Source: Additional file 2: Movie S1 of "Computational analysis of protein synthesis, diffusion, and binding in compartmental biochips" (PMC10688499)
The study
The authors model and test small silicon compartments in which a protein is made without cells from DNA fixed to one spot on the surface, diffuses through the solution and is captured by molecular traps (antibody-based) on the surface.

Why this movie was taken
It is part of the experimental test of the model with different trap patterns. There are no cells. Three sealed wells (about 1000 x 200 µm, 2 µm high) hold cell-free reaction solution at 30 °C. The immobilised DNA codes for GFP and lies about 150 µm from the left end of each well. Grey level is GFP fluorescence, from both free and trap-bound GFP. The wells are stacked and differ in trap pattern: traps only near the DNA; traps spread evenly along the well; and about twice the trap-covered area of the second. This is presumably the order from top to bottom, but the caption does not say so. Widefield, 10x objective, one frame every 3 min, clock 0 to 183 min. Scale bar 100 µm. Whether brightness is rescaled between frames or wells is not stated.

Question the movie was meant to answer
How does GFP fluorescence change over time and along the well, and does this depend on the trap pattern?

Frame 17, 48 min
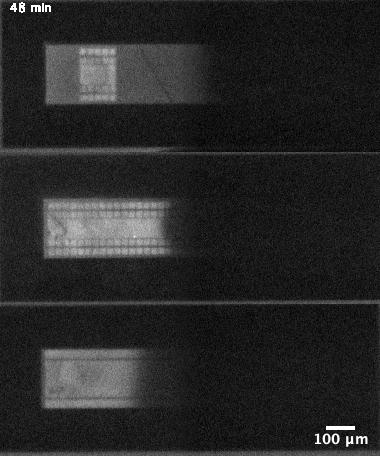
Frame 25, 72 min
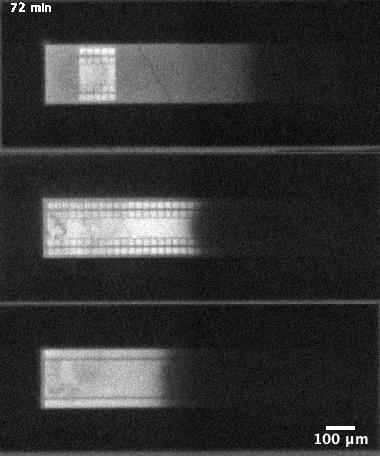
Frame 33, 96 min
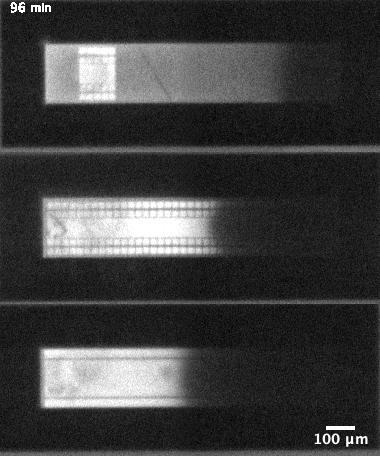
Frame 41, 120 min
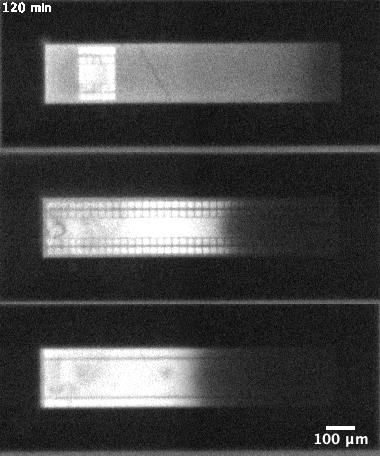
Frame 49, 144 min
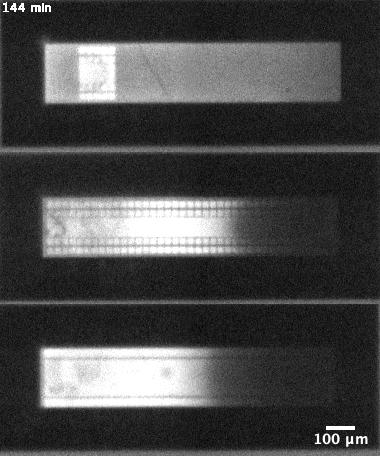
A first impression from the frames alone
A steep GFP front travels through territory that should have no traps. Frames: beyond the local trap block, GFP forms a plateau with a steep edge. The edge moves roughly 700 µm along the well by 72 min and stays recognisable until about 135 min, well past the fixed illumination step. Established knowledge: free diffusion from a source gives a smooth profile that flattens with time, so a travelling edge needs binding that removes GFP ahead of it. Inference: weak adsorption sites, or stray antibody left by patterning, act as a second, low-capacity trap over the whole floor or ceiling. A model with traps only in the block would then overestimate early spread, and the local-trap well would really be a weak distributed-trap well.

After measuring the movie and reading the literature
Hidden capture sites slow GFP outside the traps
In the one chamber described as having protein traps only near the DNA, newly made GFP spreads as a travelling step rather than a smooth haze, best explained by capture over most of the chamber; the authors' simulation includes such sites, although their text and drawing do not.

The decisive experiments, a trap-free well, GFP that cannot bind, or a wash, do not exist in this material, and the claim rests on one well.

In that well GFP is made near one end of a shallow chamber, with traps said to lie only around the DNA. Free diffusion should give a smooth curve with a long tail. Instead the signal slopes gently beyond the block and then drops. The drop moves from 486 µm from the left wall at 39 min to 697 at 72 and 945 at 132 min. It is a true edge in 32 of 32 frames and advances or holds in 30 of 31 steps; simulated diffusion without outside sites passes the same test in 0 of 32. It passes the illumination step at about 40 min and is not clipped. The observation is confirmed, though the region behind brightens throughout and the edge softens relative to it.

The cause is inferred. Models with free source timing cannot make the edge by diffusion (rms 12.4) or with slow GFP brightening (11.1). Saturable sites outside the block together with slow brightening reach 4.1, but sites alone only 8.5, with an implausible diffusion constant, and nothing reaches the noise of 1.6. Across three shading corrections and two time windows, outside sites win in 6 of 6, with capacity of at least about 60-80 grey levels but often no upper limit. So the first reader is right about binding outside the block, and probably wrong that it is weak. In 2 of 2 wells with stated distributed traps a similar front moves more slowly, which fits, although those wells could also differ in expression. An unmodelled process such as oxygen limitation is not excluded.

The source paper contains much of this without saying so. Fig. 8a plots the same shoulder at 1 h. The text says traps were only near the DNA, but Table 8 gives the matching simulation distribution 39, drawn at about 0.5 along the whole well and at most about 0.73 in the block. With the paper's parameters, block-only traps or a 0.1 background give no edge; 0.5 gives a knee near box 51. A block-only model would fail, as predicted, but the authors did not use one.

What is left is a mismatch between text and supplement, the time course, and an open question: leftover antibody, adsorption, or an intended thin coating. Binding-limited fronts are long established. Interest is moderate, because it changes how the local-trap test should be read.

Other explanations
1. Free diffusion only: smooth tails at all times, 0 of 32 frames pass the edge test; about 3%.
2. Illumination step: passed at about 40 min; about 1%.
3. Slow GFP brightening alone: 11.1 rms, 0 of 32; about 3%.
4. Display scaling or clipping: not clipped in the tested region; about 1%.
5. A limiting substance such as oxygen, bulk flow, or another process not modelled: not tested and not excluded; it would have to explain the slower fronts in wells 2-3, which could also differ in expression; about 7%.
Within the binding explanation: sites unintended (leftover antibody or adsorption) against an intended half-density coating with simplified text; the movie cannot separate them.

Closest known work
Nearest opened: PMC10688499 itself. Same profile at 1 h and a simulation with half-density traps outside the block. Left as new: the front followed through time, the test that block-only traps fail, and the mismatch between text and supplement.
PMC13721159 (passages read): DNA-brush chip where signal spreads and lights up patterned anti-HA antibodies, with a local background from the pattern; no travelling front outside the pattern in the passages read.
PMC8895951 (passages read): tumour binding-site barrier, citing the 1990 percolation model; same principle, different system.
PMC4335178 (not opened, abstract only): immobile sites slow calcium diffusion. PMC8023806 (not opened): expression on brushes, different question. Ref. 26 was not found in the searchable set.

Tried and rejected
A check profiles used partly wrong rows; a check background subtraction and sigmoid fits are invalid and replaced by a check. A border-driven model with local-equilibrium binding and no brightening gave only a modest gain (12.6 to 10.0), which speaks against simple binding alone; its flat-field variant printed no result. Single-start fits were repeated with six starts. My earlier statements that wells 2-3 are steeper (true in absolute units; relative steepness is similar) and that the outside/block ratio of 0.65 matches the paper's 0.5/0.73 are withdrawn as evidence: the block clips and capacity is bounded only from below. Seven further searches or search results gave nothing closer (28 in all).

